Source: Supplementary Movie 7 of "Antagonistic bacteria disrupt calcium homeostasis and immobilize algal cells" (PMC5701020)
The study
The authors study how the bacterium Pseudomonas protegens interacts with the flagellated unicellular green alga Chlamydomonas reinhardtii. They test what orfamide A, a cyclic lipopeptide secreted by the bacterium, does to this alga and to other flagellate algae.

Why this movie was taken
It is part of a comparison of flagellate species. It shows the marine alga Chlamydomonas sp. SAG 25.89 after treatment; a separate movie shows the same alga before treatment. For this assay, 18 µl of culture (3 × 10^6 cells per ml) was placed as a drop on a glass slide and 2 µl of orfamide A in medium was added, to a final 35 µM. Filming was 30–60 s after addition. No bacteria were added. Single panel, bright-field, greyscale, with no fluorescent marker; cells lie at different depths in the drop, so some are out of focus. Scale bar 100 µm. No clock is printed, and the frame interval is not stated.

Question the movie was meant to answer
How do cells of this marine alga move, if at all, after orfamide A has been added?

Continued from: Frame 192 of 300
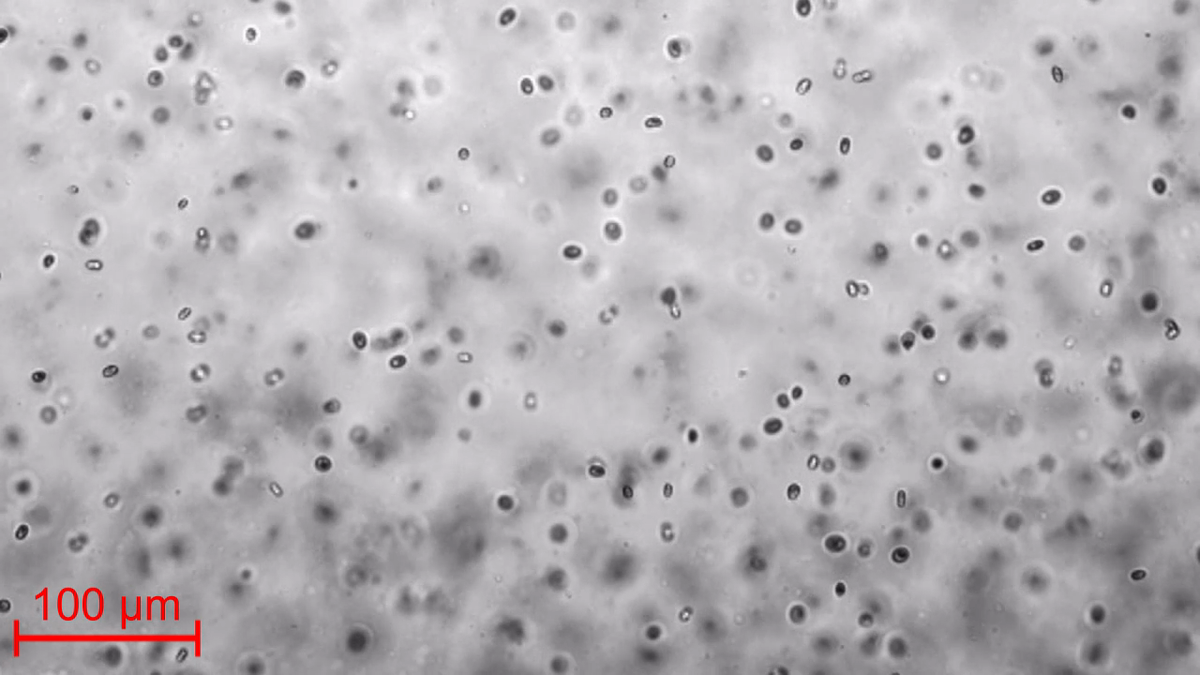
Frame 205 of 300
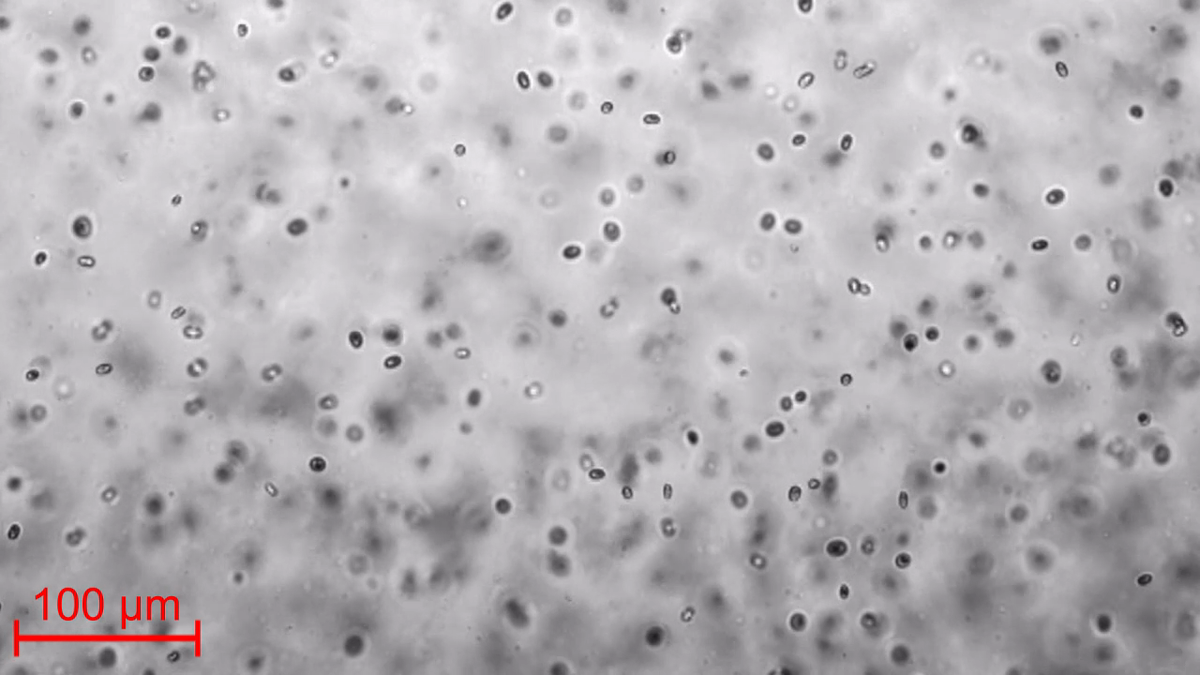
Two swimmers that had slowed pick up speed again, so their slowdowns were not lasting paralysis. Left of the midline, the cell that had nearly halted moves off from about frame 195 and covers about 90 µm toward the left edge, slightly out of focus. In the right half, what is probably the deeper blurred cell resumes and travels about 90 µm inward and toward the upper edge. The small stop-and-go cell leaves over the left edge near frame 197. Flagella that pause and restart fit transient arrest better than shedding, although a turn along the viewing axis could imitate a pause.

Other movement is weaker. Right of centre, a small oval cell travels about 12 µm toward the lower edge and comes alongside a neighbour that hardly shifts. Left of centre, a pale cell turns from upright to oblique while advancing only about 6 µm. Feeble or unequal beating of the two flagella could produce this, but an elongated body can also tumble in shear.

Most cells stay passive, with sharp cells near the centre almost fixed and those toward the sides carried outward about 3-6 µm. Cell bodies remain intact.

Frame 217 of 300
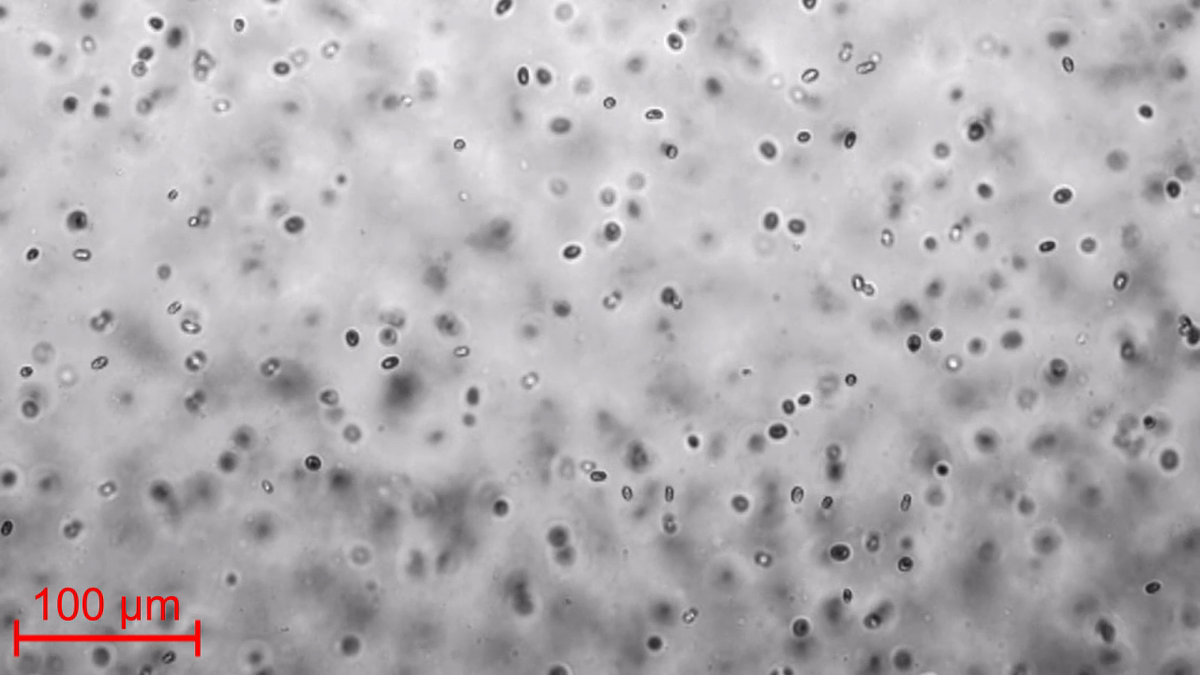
Two cells keep swimming vigorously, which shows that a strong flagellar beat can be sustained in orfamide A, while passive transport still carries most of the population. In the left half, the resumed swimmer covers about 105 µm, curving toward the upper left corner and sharpening on the way. Near the midline, the other travels about 95 µm toward the upper edge on a nearly straight course, with no sign of tiring. Their neighbours shift only about 3 µm, so flow cannot account for them.

Right of centre, the small oval cell covers another 12 µm or so, down and outward, leaving the neighbour it had come alongside, which moves only 1–2 µm. Keeping its earlier pace favours a weak flagellar beat over a chance jolt, although slightly different flow at its depth remains possible.

Left of centre, two blurred, closely spaced cells line up until their outlines overlap while their midpoint shifts only about 7 µm. Passive turning of a loosely associated pair in shear would explain this, as would two separate cells drifting into line.

Sharp cells near the centre are almost fixed. Cell bodies remain intact, and there is no progressive paralysis of the cells still swimming.

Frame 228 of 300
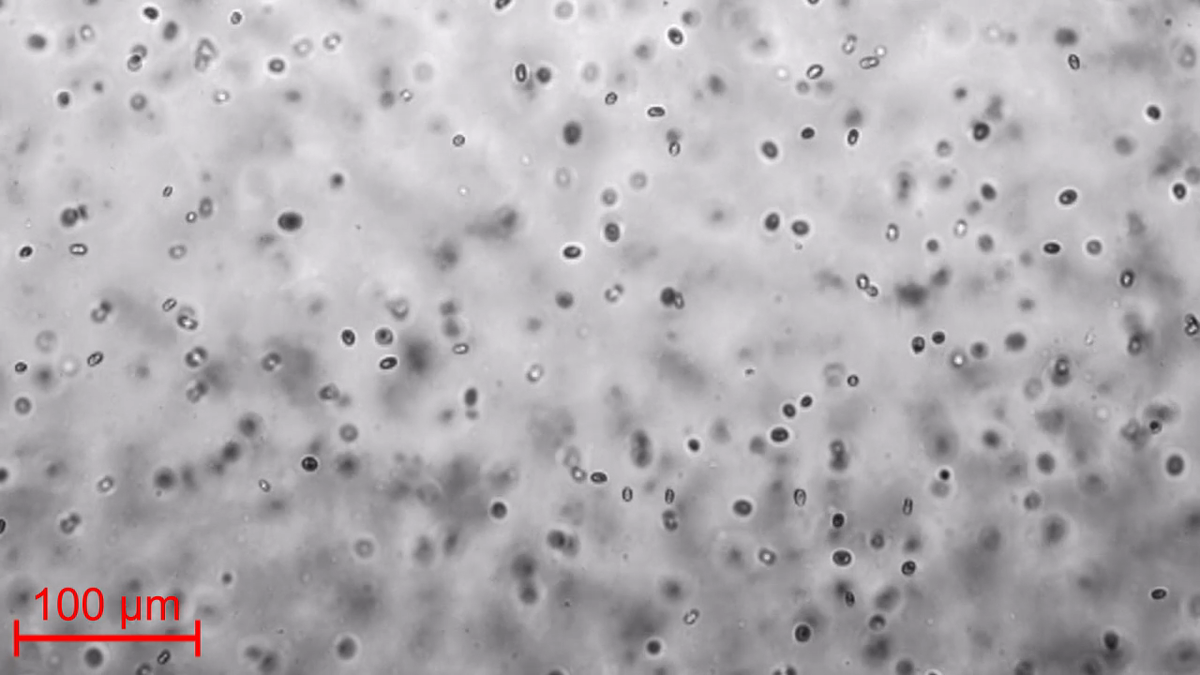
Vigorous swimming continues in a few cells. In the upper left, the resumed swimmer stays dark and sharp as it leaves near the corner by about frame 225. Near the midline, the second fast cell goes on about 65 µm toward the upper edge, fading from focus. A third, blurred, has come in from the lower edge on the right and climbs about 90 µm by frame 228. Their speeds, around 6–8 µm per frame, are far above the 1–2 µm that sharp cells near the centre move over the whole interval.

The small oval cell right of centre covers another 12 µm or so, again down and outward. Its steadiness fits a weak flagellar beat, but its course runs roughly parallel to the slower drift of its neighbours, so faster outward flow at its depth is a stronger alternative than I allowed before.

Left of centre, what is probably the blurred pair whose outlines overlapped now reopens, its cells about 10 µm apart. Cells in adjacent flow layers sliding past one another would produce this without adhesion or steering.

Cell bodies remain intact, so lost propulsion in most cells, rather than lysis, still describes the population.

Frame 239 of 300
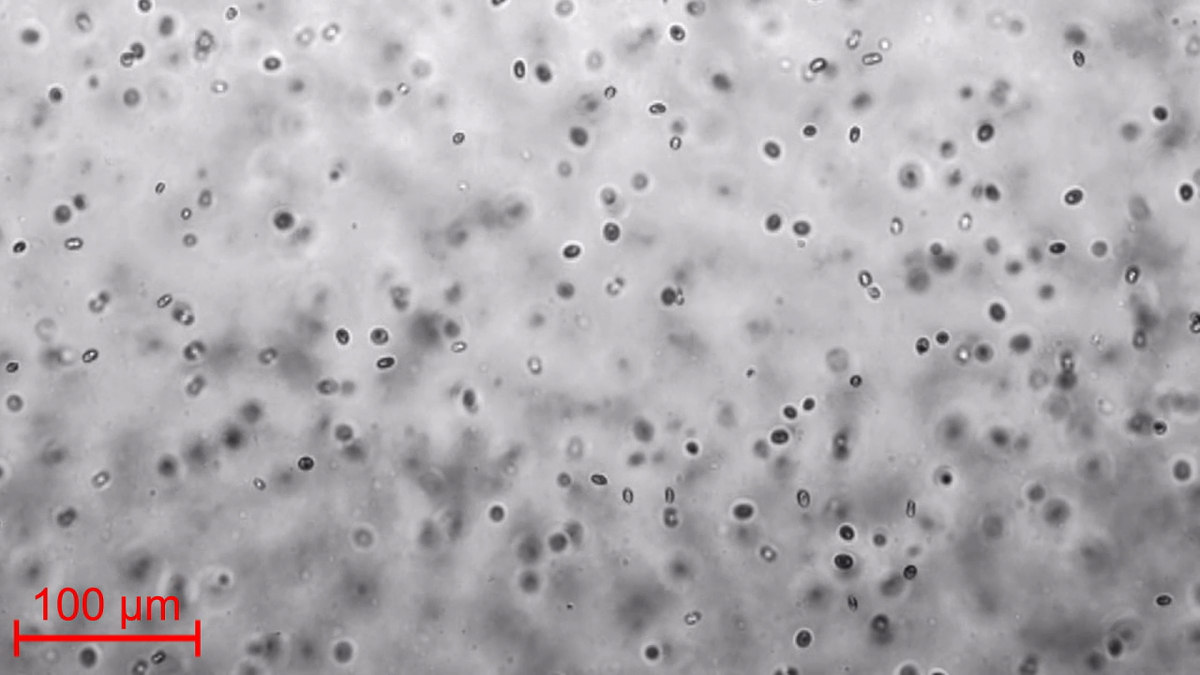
At least one cell still beats its flagella strongly, as a few have done throughout. In the lower right, the blurred cell that came from the lower edge travels about 90 µm toward the upper edge and slightly inward, advancing throughout and sharpening as it climbs or sinks into focus. It overlaps a blurred neighbour by frame 237 and is clear of it by frame 239, while that neighbour and others nearby move only about 1–5 µm. Flow can hardly explain such a difference. The sustained, nearly straight course suggests that ATP-fuelled dynein still drives an effective beat of the flagella, though these are unresolved.

The small oval cell right of centre probably continues more slowly, about 8 µm down and outward, leaving faster local flow as plausible as weak swimming.

Most other cells still drift passively, with intact bodies. Vigorous swimming therefore remains rare but possible under orfamide A. In the untreated movie it is the rule, so the rarity probably reflects the treatment.

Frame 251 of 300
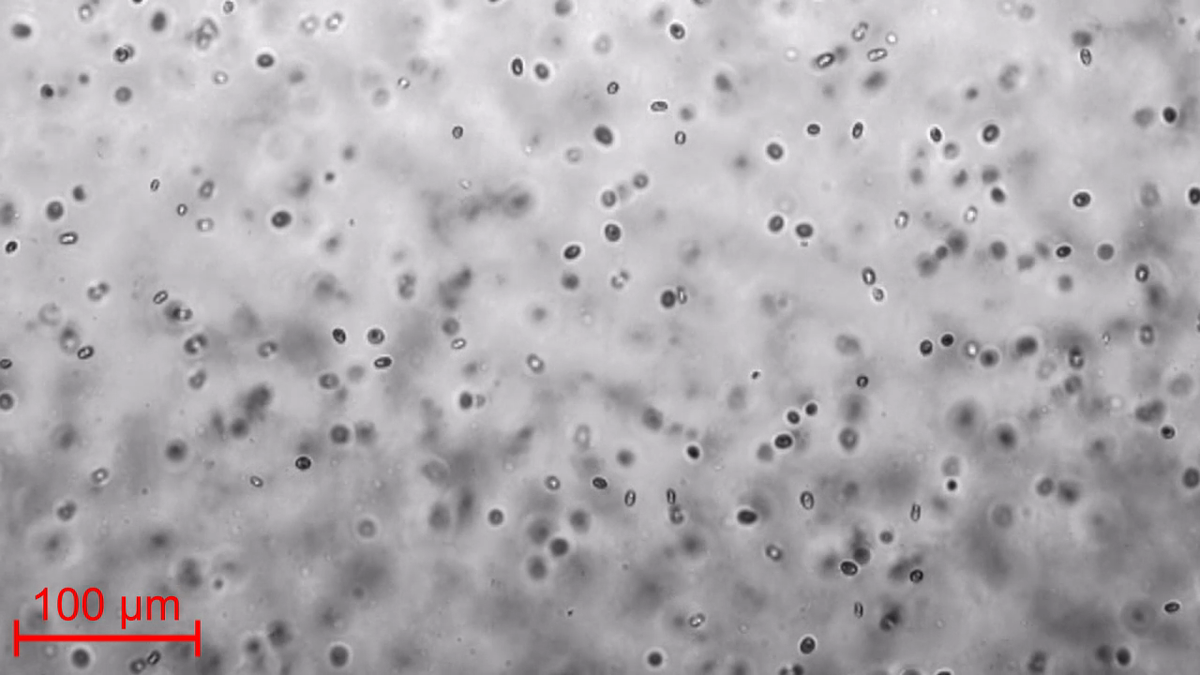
The strong swimmer in the right half keeps its flagella beating, so its propulsion has been sustained rather than a brief burst. The sharp cell, probably the one last seen climbing from lower right, travels another 100 µm or so toward the upper edge and slightly inward, on a nearly straight course. It passes several blurred cells and slows only modestly near the end, while sharp neighbours move about 3–5 µm. Such a course suggests that its two flagella still beat in balance, with no visible arrest under orfamide A.

Weaker movement is also present. Near the upper edge by the midline, a dark cell shifts about 14 µm sideways while its neighbours barely move. At lower right, the upper of two close dark cells descends about 14 µm past its neighbour and loses focus. Feeble beating or flow at another depth could explain either.

Most other cells still drift passively and remain intact. Because nearly all in-focus cells swim in the untreated movie, sensitivity or exposure to the lipopeptide probably varies between cells.

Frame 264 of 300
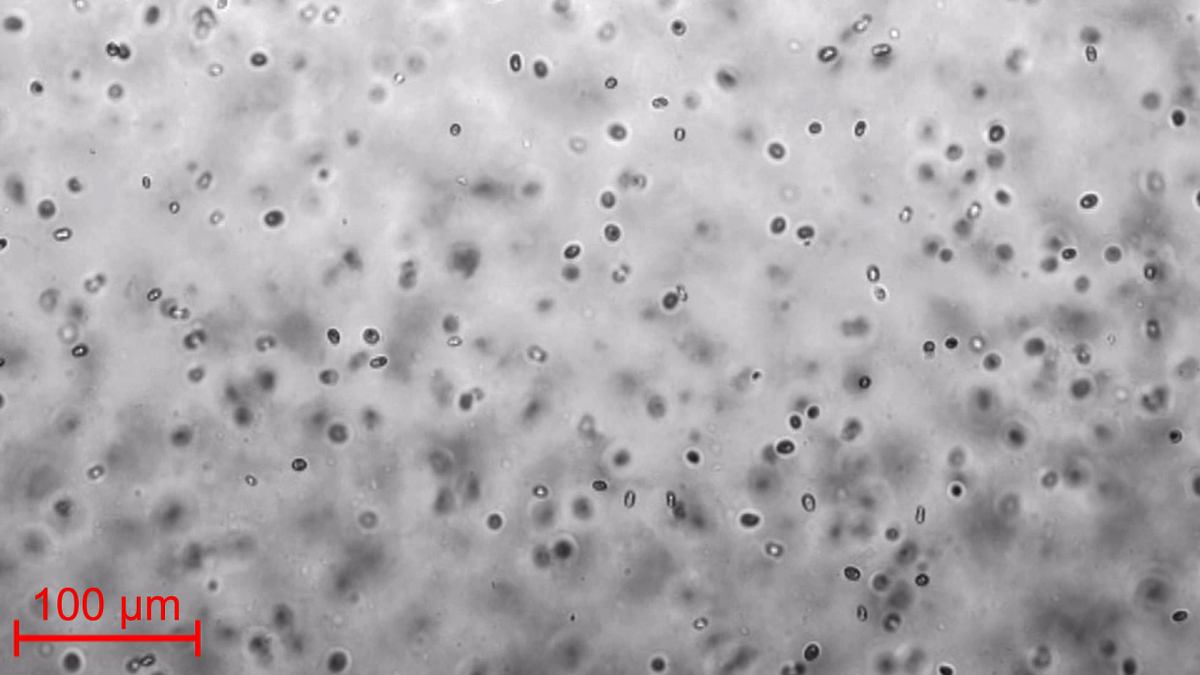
The strong swimmer never stops: it leaves the field still beating. The sharp cell in the upper right travels about 70 µm more at its earlier pace and crosses the upper edge near frame 260, while neighbours shift by only a few micrometres. Followed since it came in from the lower edge, it has crossed the whole field without arrest, so full flagellar function can persist for long under orfamide A.

After its exit, most of what remains is carried passively. Slower movement persists. At lower right, a cell leaves its dark neighbour and travels about 17 µm outward and downward, sharpening and then blurring as it crosses the focal plane, while that neighbour drifts about 4 µm. Such oblique travel suggests weak swimming, although sinking combined with flow could also produce it. By the midline near the upper edge, the dark cell noted earlier continues sideways about 8 µm past almost fixed cells, making a chance jolt less likely.

Cell bodies remain intact, so impaired or intermittent beating in most cells still fits better than lysis.

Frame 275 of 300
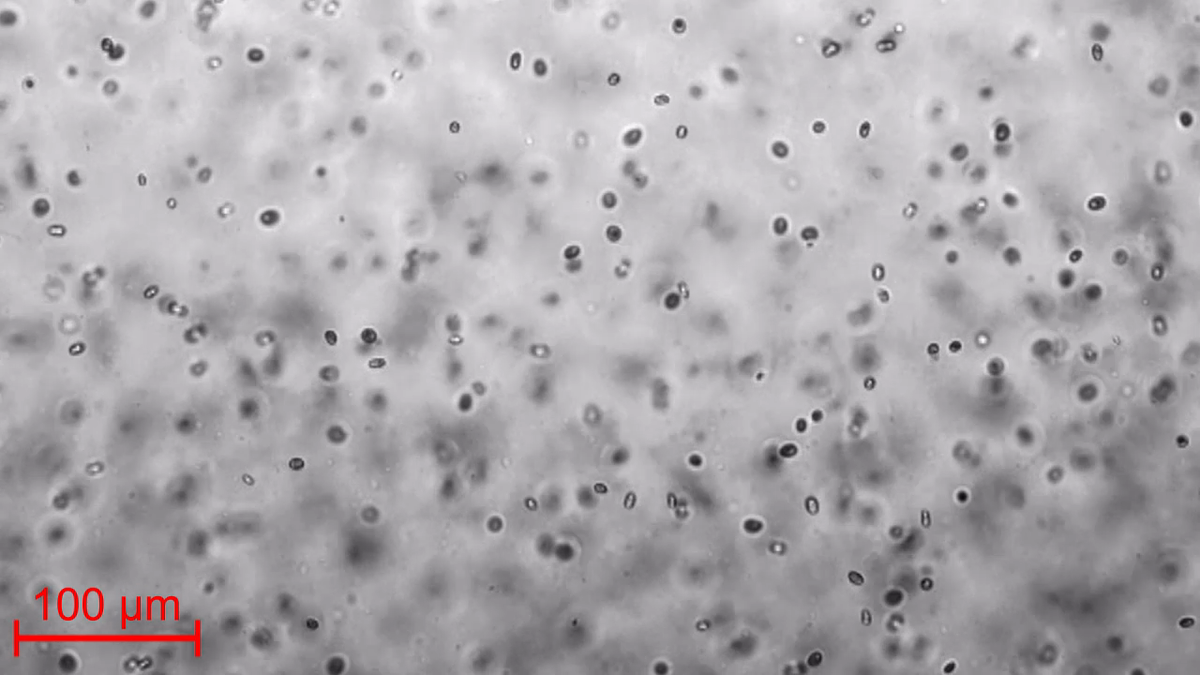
Passive transport dominates until another vigorous swimmer arrives. From frame 270 a dark, sharp cell comes in over the lower edge in the left half and covers about 40 µm toward the upper left by frame 275, about 8 µm per frame, while cells beside it hardly move. With the earlier strong swimmer gone over the upper edge, this shows that a full flagellar beat is not confined to one exceptional cell.

A few cells still show slow movement of their own. By the midline near the upper edge, the dark cell keeps going sideways, another 8 µm or so, while its neighbours barely shift. Its persistence over three intervals makes a weak, sustained flagellar beat more likely, though a faster layer of flow is not excluded.

At lower right, probably the same oblique traveller covers about 11 µm more, down and outward. It sharpens early and then slows. The earlier blurring was therefore not a one-way exit from focus, so steady sinking alone explains its path less well than changing depth through swimming or circulation. Toward the right edge, a blurred cell also moves about 12 µm down and outward while a sharp neighbour drifts about 4 µm.

Most cell bodies stay visibly intact.

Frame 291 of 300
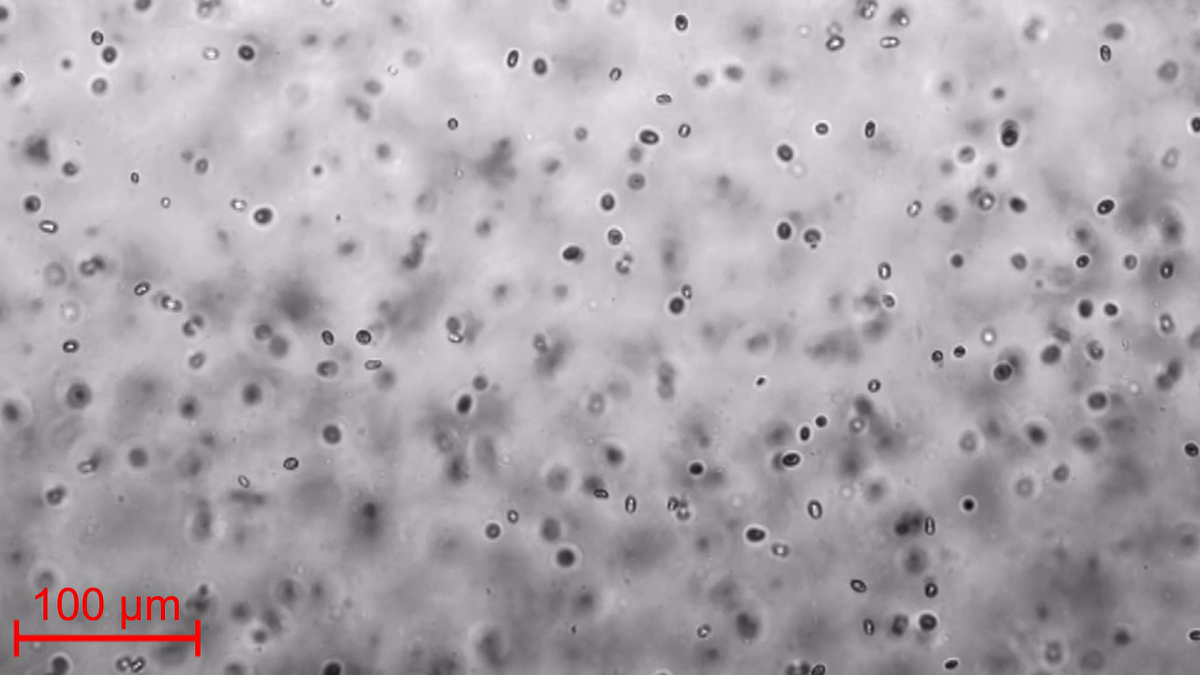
At least one cell in the lower left still swims vigorously, so late treatment has not abolished flagellar propulsion throughout the population. This dark cell travels about 130 µm toward the left and upper edges, on a nearly straight course and at a fairly even pace, while sharp neighbours move about 2-5 µm. It blurs toward the end without clearly slowing, as expected if it swims out of the focal plane rather than arresting.

Nearer the left edge, a blurred cell enters and moves about 35 µm inward, as another heads outward and upward. The second is probably a cell that hardly moved until frame 280. If so, its beat resumed, which would argue for reversible quiescence over flagellar shedding; overlap with a neighbour makes its origin uncertain.

The oblique traveller at lower right probably covers another 24 µm, and the midline cell about 9 µm sideways, so weaker movement persists. Most cells still drift passively and look intact, favouring uneven motility over wholesale lysis.

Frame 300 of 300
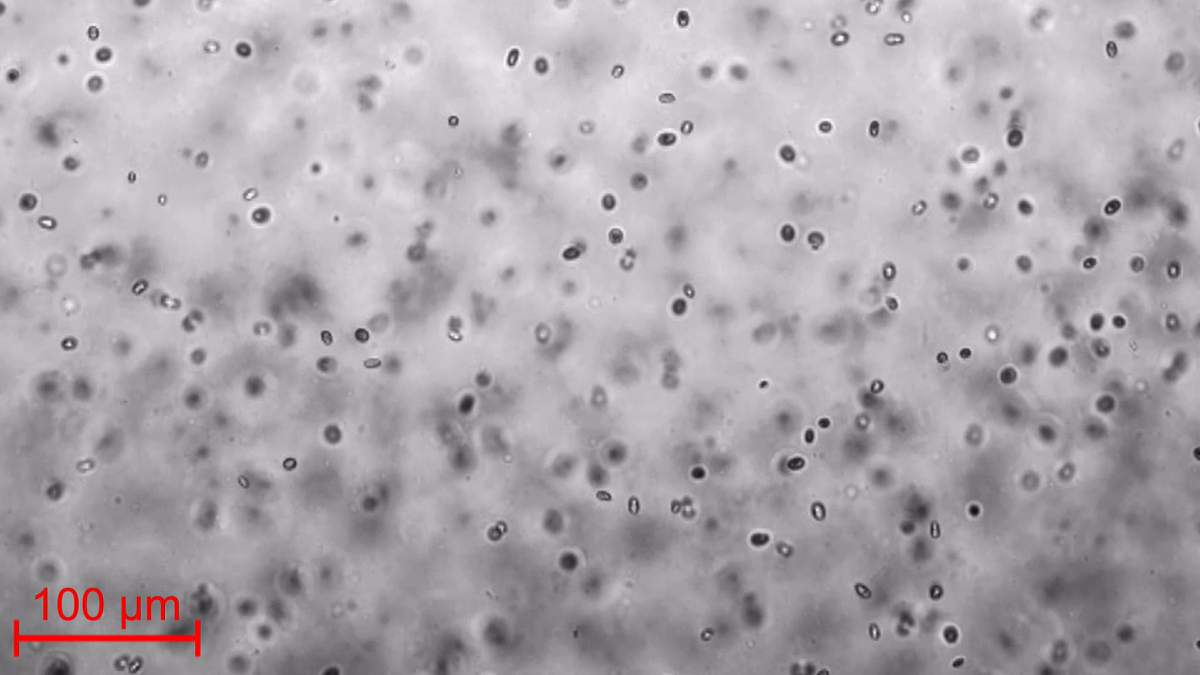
Most of the population ends the movie carried passively, but flagella are still working in a few cells. The lower-left swimmer, now blurred, goes on about 60 µm toward the left and upper edges, passing among other blurred cells with no clear halt before the end; the overlap leaves its identity probable rather than certain.

Weaker movement persists as well. The oblique traveller at lower right advances about 14 µm more at nearly its earlier pace, and the midline cell about 10 µm sideways, while sharp neighbours move about 2–4 µm. That persistence favours feeble flagellar beating, though flow at another depth could contribute. Toward the right edge, two closely spaced cells shift together by about 9 µm while their profiles repeatedly change between round and oval. Such rapid turning with little progress suggests unbalanced beating, possibly in a linked pair; shared flow with passive tumbling remains possible.

Cell bodies still look intact. Throughout, 35 µM orfamide A neither visibly lysed this marine alga nor abolished swimming in every cell. Set against the untreated movie, in which nearly all in-focus cells swim, motility is greatly reduced. Whether Ca2+ is involved needs Ca2+ measurements.

